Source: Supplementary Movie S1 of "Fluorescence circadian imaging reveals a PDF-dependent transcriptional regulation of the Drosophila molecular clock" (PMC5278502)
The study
The authors built fluorescent reporters of the Drosophila molecular clock and use them to follow single clock neurons live in cultured larval brains and in dissociated neurons, including under drug and neuropeptide treatments.

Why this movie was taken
It is part of testing whether the transcription reporter can be followed in a living explant; no drug treatment is described. A whole third-instar larval brain, from a larva kept in 12 h light:12 h dark, was dissected at ZT11 (ZT0 = lights on) and cultured in constant darkness at 25 °C; imaging of such explants began at ZT18. The reporter, 3×69-VNP, is a short-lived, nuclear-targeted yellow fluorescent protein driven by three copies of an E-box enhancer of the period gene; it reports CLK/CYC transcriptional activity. Left: reporter in green, clock neurons marked by 1982clk-gal4, UAS-mCD8::RFP (membrane) in magenta. Right: reporter alone, lighter blue meaning higher level. Confocal, one time point every 3 h for 54 h; hours are printed. No scale bar; neuron subtypes are not labelled in the frames seen.

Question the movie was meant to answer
How does reporter fluorescence in individual clock neurons behave over time in a cultured brain?

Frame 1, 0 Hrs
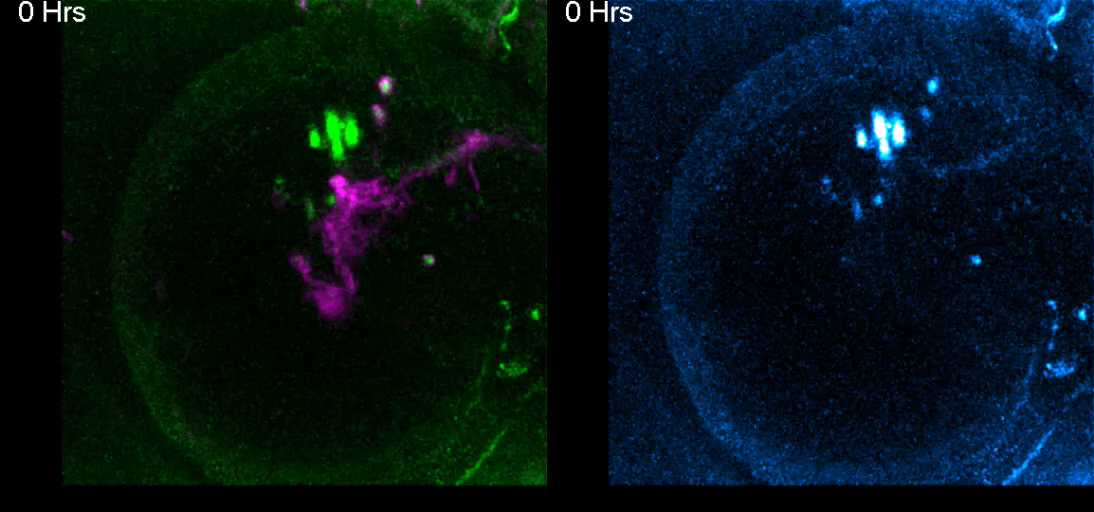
The larval brain keeps time with a few clock neurons in each hemisphere. In each of them, CLK/CYC binds E-boxes and drives period and timeless. PER and TIM proteins build up, enter the nucleus and repress CLK/CYC, and their later degradation releases it, giving a loop of about 24 h. In other work, this transcription peaks in the early night. The short-lived nuclear 3×69-VNP should follow that activity with a lag for protein synthesis, maturation and decay. The movie asks whether each neuron keeps rising and falling in darkness without light cues, and whether the neurons agree in phase.

At 0 h, around ZT18 if the printed clock starts with imaging, CLK/CYC output has already loaded VNP into several neurons, but unequally. A tight group of about four cells carries very strong, near-saturated nuclear signal, so differences among them may be hidden. Nearby and scattered nuclei are much dimmer. These levels may reflect cell type, phase or depth. The RFP membrane label outlines an arbor and a process leaving it, and coincides with a few dim nuclei. The bright group shows little RFP, so the driver is probably weak there. Signal at the brain's edge is probably autofluorescence. One time point cannot show whether any cell is rising or falling.

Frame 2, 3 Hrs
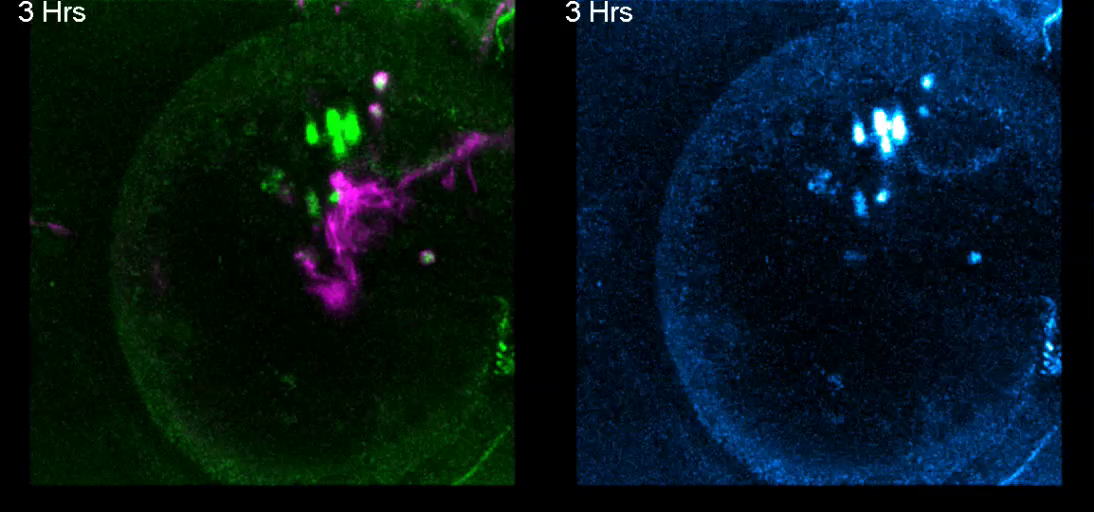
Several of the weaker clock neurons now hold more VNP, and two of them gain more than the rest. The two nuclei just below the bright group roughly double, the loose cluster beside them is clearer, and a faint nucleus near the lower part of the arbor has become easier to see. In the two nuclei, synthesis has probably outpaced the reporter's rapid turnover over the last three hours.

Part of the change is general, however. The isolated neuron and the two RFP-positive cells above gain about a quarter to a half in VNP, their RFP and that of the arbor rise by a similar fraction, and the bright group's saturated area widens slightly. The explant has also shifted, so better focus or a brighter optical path probably explains the common gain. Only the roughly twofold rise of the two nuclei clearly exceeds it, and a change in their own depth is still possible. The bright group stays near saturation, which could hide a rise or a modest fall.

At about ZT21, period transcription would be expected to be past its early-night peak. VNP could still be climbing because of the delay from transcript to mature nuclear protein, or these cells may run later than others. One interval cannot establish a rhythm.

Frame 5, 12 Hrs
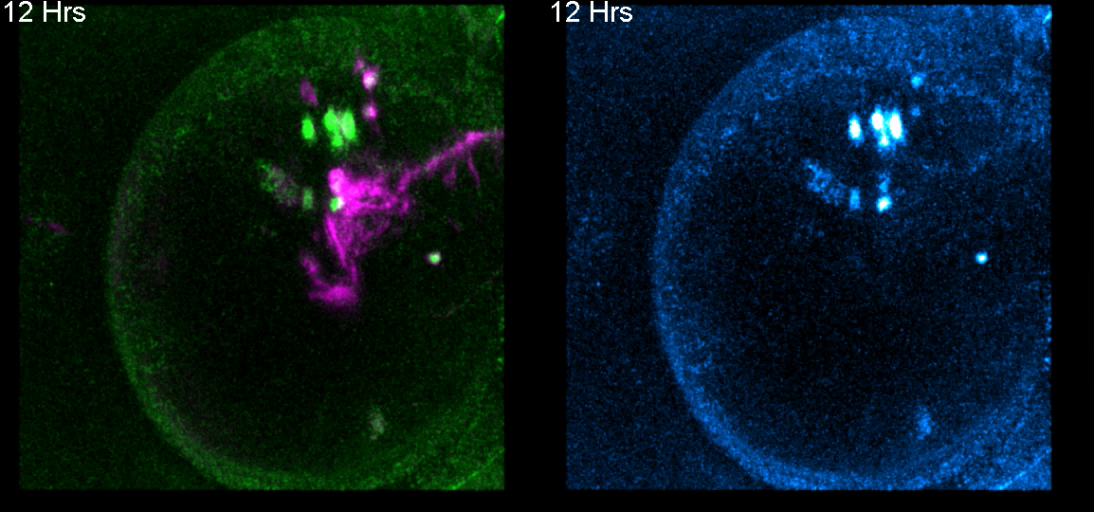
The clock neurons are now moving in different directions, so their CLK/CYC output is not changing as one block. In the bright group, VNP has begun a slow net loss: the nuclei keep saturated cores but their bright areas shrink, most clearly in the lowest cell. The two RFP-positive cells above dim by 6 h and stay lower, and the faint nucleus by the lower arbor fades out. Meanwhile the isolated neuron gains VNP to a maximum at 9 h, then gives back more than half of that gain by 12 h while its RFP barely changes. The nucleus against the arbor stays strong, and a weaker one appears just above it.

The bright group also acquires the driver's RFP label, which was almost absent at 0–3 h and now overlies the central VNP-positive cells. This supports their identity as weakly labelled clock neurons, since in other work this driver marks all three larval groups [PMC5643464]. RFP also appears in a further upper cell that has almost no VNP. Driver output may be building up, or these cells may be better focused; RFP in the isolated neuron hardly changes, so it is not a uniform gain.

At about CT6, falling VNP in the group fits PER/TIM repression earlier in the cycle, with residual reporter still being cleared. The isolated neuron's peak near CT3 may reflect another phase; in other work, PER in larval DN2s cycles in antiphase to LNvs and DN1s [PMC2628352], but identity is unproven here. Bleaching alone cannot explain opposite changes.

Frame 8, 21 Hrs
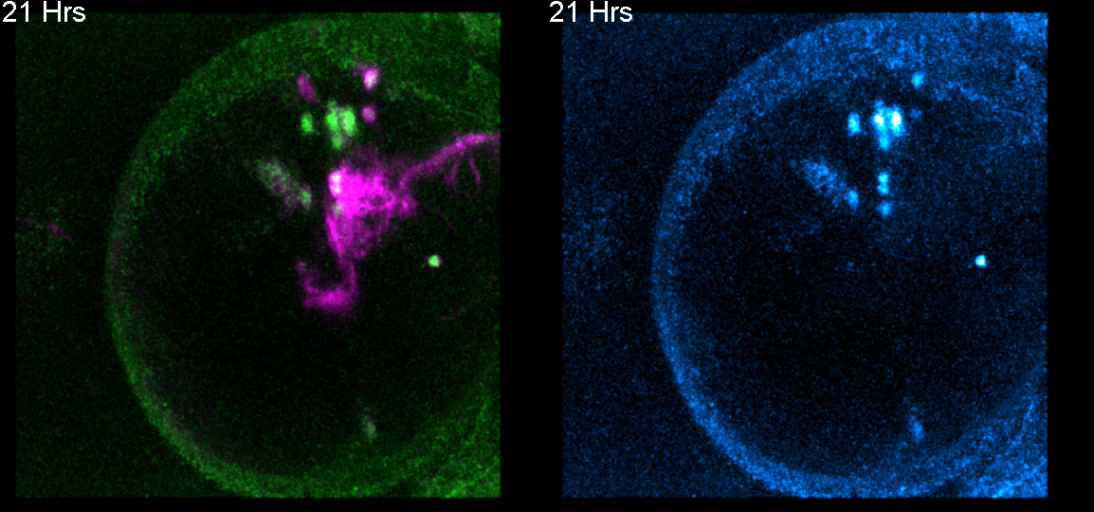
VNP keeps falling in the bright group: its nuclei lose reporter gradually at each time point, and by 21 h only small saturated cores remain in the central pair. The outlying cell has dimmed clearly too. RFP on the same central cells stays level over these hours, so a loss of focus does not explain the fall. CLK/CYC-driven synthesis is probably too low to replace the short-lived reporter as it is degraded.

The neurons beside the arbor diverge. The lowest nucleus, strong until 15 h, fades over the next six hours, while the two just above it gain VNP and overtake it. RFP around the fading nucleus does not drop, so its loss is probably real. These neighbours may run in different phases, although the stronger RFP around the rising pair means a small depth change could contribute there. The isolated neuron dips at 15 h and is high again by 18–21 h, which argues against uniform bleaching or general loss of health.

This is about CT15, when period transcription should already have been rising again. The bright group's continued fall could reflect reporter lag, delayed phase or damping in culture; only a later rise would show that its clock is still cycling.

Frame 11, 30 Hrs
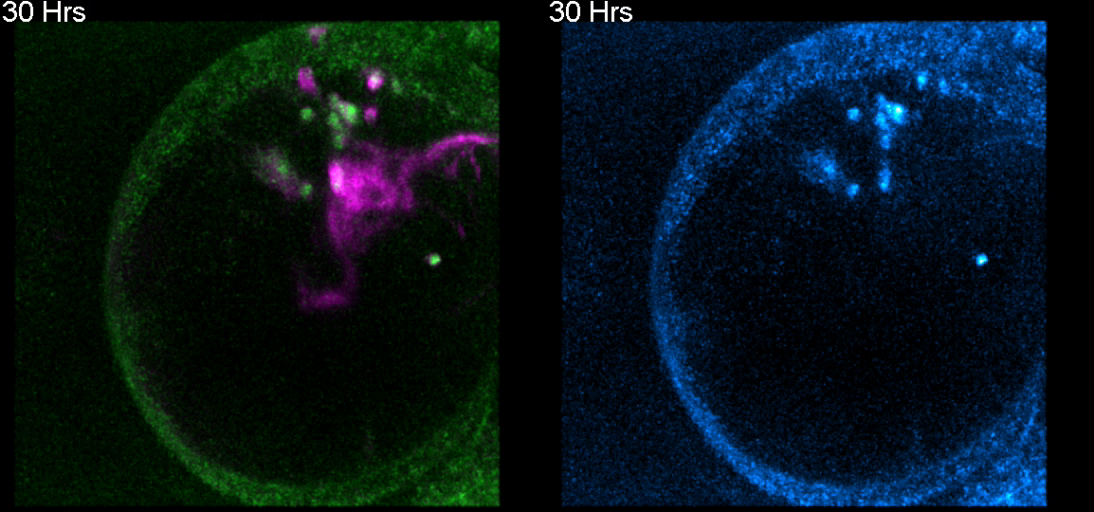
The bright group is still losing VNP and has not entered a visible second rise. By 30 h only one cell keeps a strong core, its neighbours are dim and grainy, and the outlying cell has shrunk to a weak spot. At 24 h, the same circadian time as the start, this group was already far below its 0 h level. RFP on these cells stays almost level from 21 to 30 h, so focal drift is unlikely to be the main cause. CLK/CYC output there is therefore probably damped, delayed or running on a longer period in culture.

The lowest nucleus by the arbor disappears, while the pair above it persists as a merged signal, supporting their divergence. The lower of the two long-visible upper RFP-positive cells also loses VNP while keeping its RFP. The isolated neuron dips at 27 h and partly recovers by 30 h, and its RFP is also low at 27 h, so this swing may be focus rather than transcription. One nucleus sharpens within the hazy cluster beside the arbor, and a faint one emerges near the upper RFP-positive cell; these may be early rises near CT0 or shifts in depth.

The cluster low in the lobe also fades out. RFP in the lower arbor weakens over the same hours, so drift or bleaching may exaggerate the losses in that deeper region.

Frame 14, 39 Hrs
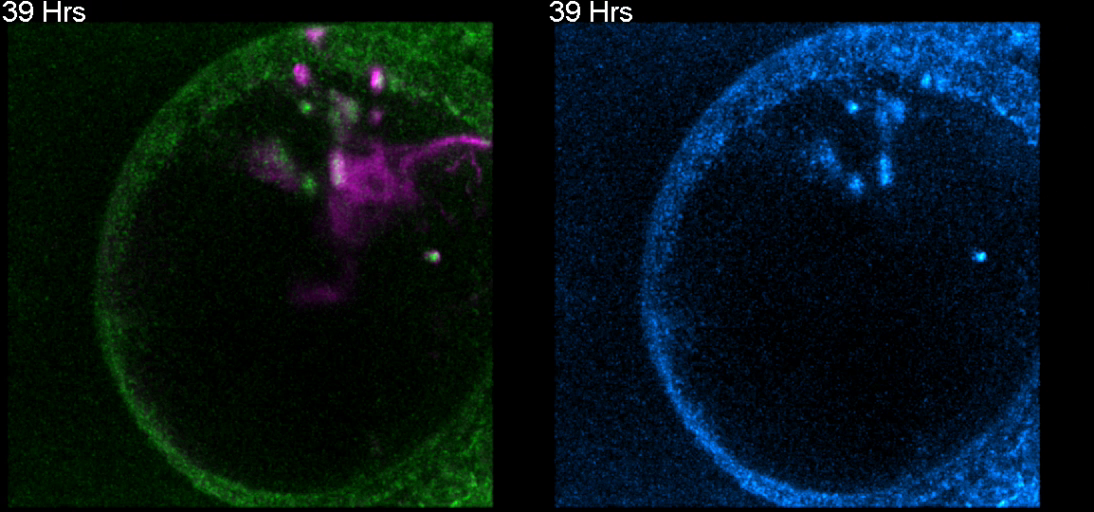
The clock neurons mostly keep losing VNP as the explant goes from about CT0 to CT9, and the original bright group has still not rebounded. Its last strong core persists at 33 h, weakens by 36 h and is only haze by 39 h, so CLK/CYC-driven synthesis is probably no longer matching reporter turnover. Falling VNP is expected at this phase, but a whole circadian cycle has now passed without a visible second peak in this group, making damping or lost coordination more likely than simple reporter lag.

The outlying cell and the nucleus at the tip of the hazy cluster stop falling and look slightly clearer at 39 h, while the pair by the arbor persists. The isolated neuron stays bright but begins to dim slightly. The candidate rises noted at 30 h were not sustained, so depth or noise probably explains them. RFP in the lower arbor also keeps fading, so drift or bleaching may deepen the apparent losses.

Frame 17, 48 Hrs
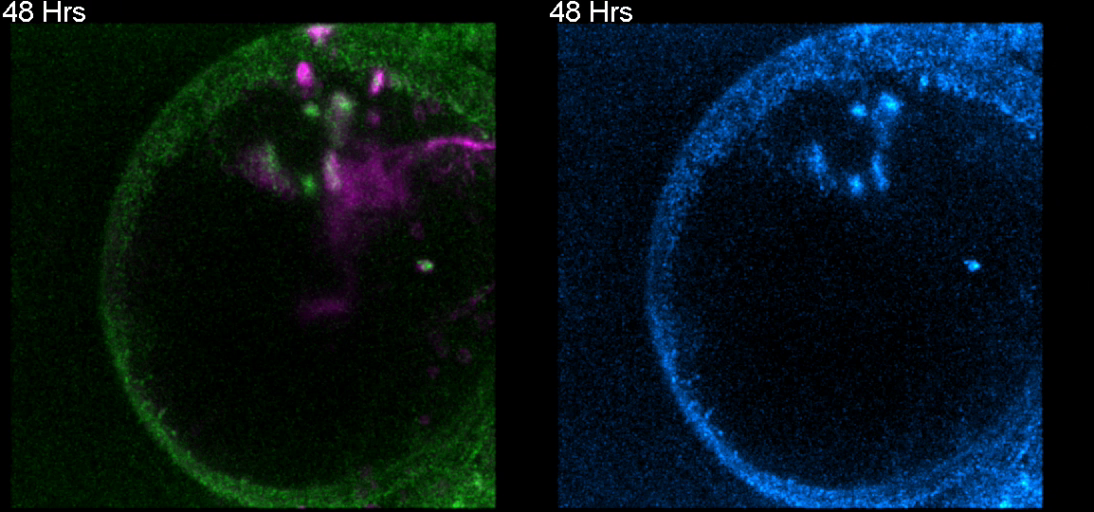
The original bright group shows a first hint of recovering VNP. It stays hazy through 42 h, then signal concentrates into a small core at 45 h that is slightly stronger at 48 h. RFP on the same cells rises by nearly the same fraction, so refocusing could account for most of this gain, and renewed CLK/CYC output is not yet shown. The level remains far below 0 h.

This is about CT18, the phase at which imaging began. In other work CLK/CYC transcription is highest in the evening and PER/TIM repress it in the late night [PMC3413713], so VNP beginning to rise only now would mean reporter lag, a late phase or a long period. The missing peak at 24 h makes a clean 24 h rhythm unlikely.

The outlying cell dips at 45 h and recovers by 48 h, and the hazy cluster firms up only in the last frame, so neither is a secure rise. The pair by the arbor weakens slightly. The uppermost long-visible RFP-positive cell has lost VNP while most of its RFP remains. The isolated neuron is dimmer at 48 h than at any time since 3 h, but its RFP also drops at 45–48 h, so this is not a secure trough.

The arbor's RFP blurs and new RFP spots appear deeper in the lobe, so the tissue is probably shifting or deteriorating.

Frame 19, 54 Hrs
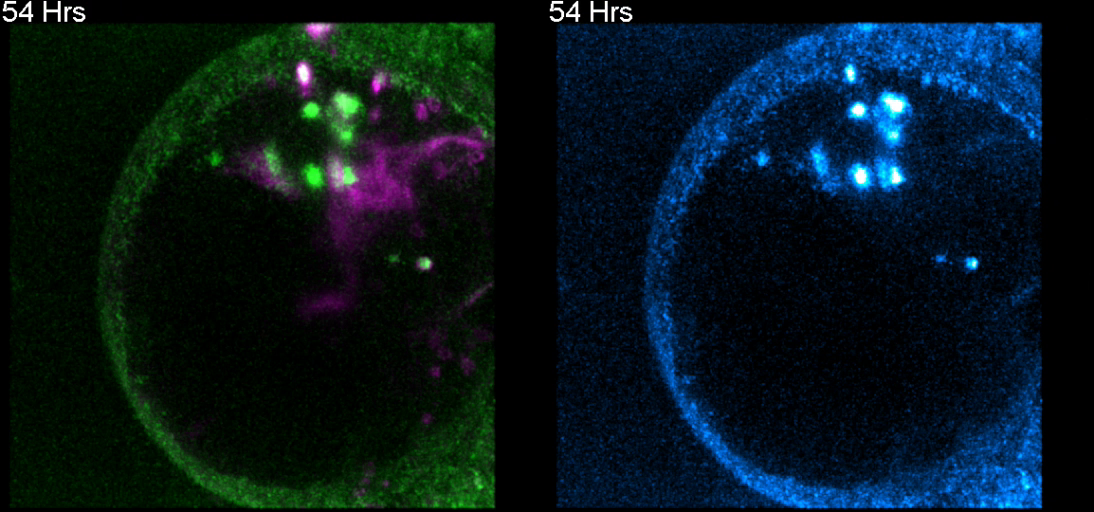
VNP now rises strongly in many clock neurons, the clearest synchronized rise of the movie, so CLK/CYC-driven synthesis is probably outpacing turnover in these cells. The outlying cell and the nucleus at the tip of the hazy cluster lead, about doubling by 51 h. By 54 h the original bright group has regained saturated cores, a nucleus below it has emerged and a cell against the arbor is strong. VNP in the bright group climbs far more than its RFP, so its capacity to express the reporter was not lost during the long decline. One upper cell, whose RFP was already strong at 48–51 h with little VNP, switches to a clear nuclear signal in the last three hours; depth alone cannot easily explain that.

The isolated neuron brightens by about a third, but its RFP rises as much, so its transcription need not have changed. The two upper RFP-positive cells seen from the start stay low and the brain's edge does not brighten, so a general gain in signal is unlikely. Depth shifts could still explain the faint new nuclei, including one beside the isolated neuron.

This is about CT0. In other work PER/TIM repress CLK/CYC in the late night and their loss in the morning lets transcription resume [PMC3413713], so cells on an unshifted 24 h schedule should not be rising now, even allowing for some reporter lag. A much delayed phase, a long period or a DN2-like phase could fit. A non-circadian rise is also possible: in other work, VNP climbs steadily in dissociated clock neurons, probably because nuclear PER feedback is impaired [PMC5643464].

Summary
In each clock neuron, CLK/CYC drives period and timeless, whose proteins return to the nucleus and repress it. Nuclear VNP should follow this activity with a lag for maturation and turnover. If imaging began at ZT18, the 0 h frame shows the bright group loaded with near-saturated VNP in the late night. Two nuclei below it roughly doubled by 3 h, and the isolated neuron peaked at 9 h, while by 12 h the bright group had begun a slow net loss and had acquired the driver's RFP label. Its VNP fell through 24 h with no visible second peak, reaching haze by about 39–42 h (CT9–12), although its RFP changed much less; synthesis was probably no longer matching turnover. Neurons beside the arbor diverged between 15 and 30 h. A small core at 45–48 h could be refocusing, but by 51–54 h (about CT21–0) many neurons rose strongly together. The explant could therefore still switch on the reporter after two days.

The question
Partly answered. VNP in individual neurons rises and falls in darkness, and not identically: the bright group is high at 0–12 h, low at 30 and 39 h and high again at 54 h, whereas the isolated neuron peaks at 9 h and then fluctuates, partly together with its RFP, without a clear trough. RFP on the same cells argues against focus alone, and opposite changes argue against bleaching alone. The movie does not show a clean 24 h rhythm: the bright group has no visible peak near 24 h, its rise falls near CT0, when PER/TIM repression would be expected on a 24 h schedule, and recording ends during that rise, so its period cannot be measured. In other work from the same reporters, more than half of larval clock neurons in cultured brains were scored as circadian [PMC5643464], so this brain need not be typical. The 3 h sampling, saturation at 0–12 h, shifting depth and the lack of subtype labels leave phase and cell identity uncertain. A larval hemisphere has nine established clock neurons [PMC5643464], and more nuclei than that carry VNP over the movie, so some may be late-appearing or non-clock cells.

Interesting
First, the bright group skips a visible peak near 24 h, then recovers by 54 h. Dissection may have reset or suppressed its clock, its cells may have lost and regained synchrony, or the late rise may be non-circadian, like the steady VNP rise reported in dissociated neurons. I am fairly sure of the decline and recovery, because RFP on the same cells changes much less, but not of the cause. Unsaturated, deeper z-stacks over five days, with brains dissected at several times and a per-null control, would test this.

Second, the isolated neuron keeps VNP without a clear trough. It may cycle weakly, have CLK/CYC activity that escapes strong repression, or clear VNP slowly. Confidence is moderate, since part of its fluctuation follows its RFP. Staining the same brain for PDF, PER and TIM, and testing an E-box-mutant reporter, would help.

Third, an upper neuron gains the RFP driver label from about 6–12 h onward, shows little VNP through 51 h, then clear signal at 54 h. It could be a late-maturing clock neuron or one starting or restarting its cycle. Confidence that the VNP switch is real is moderate, because its RFP was already strong beforehand. Volumetric tracking with a constitutive nuclear marker, compared with brains from older larvae, could separate these.

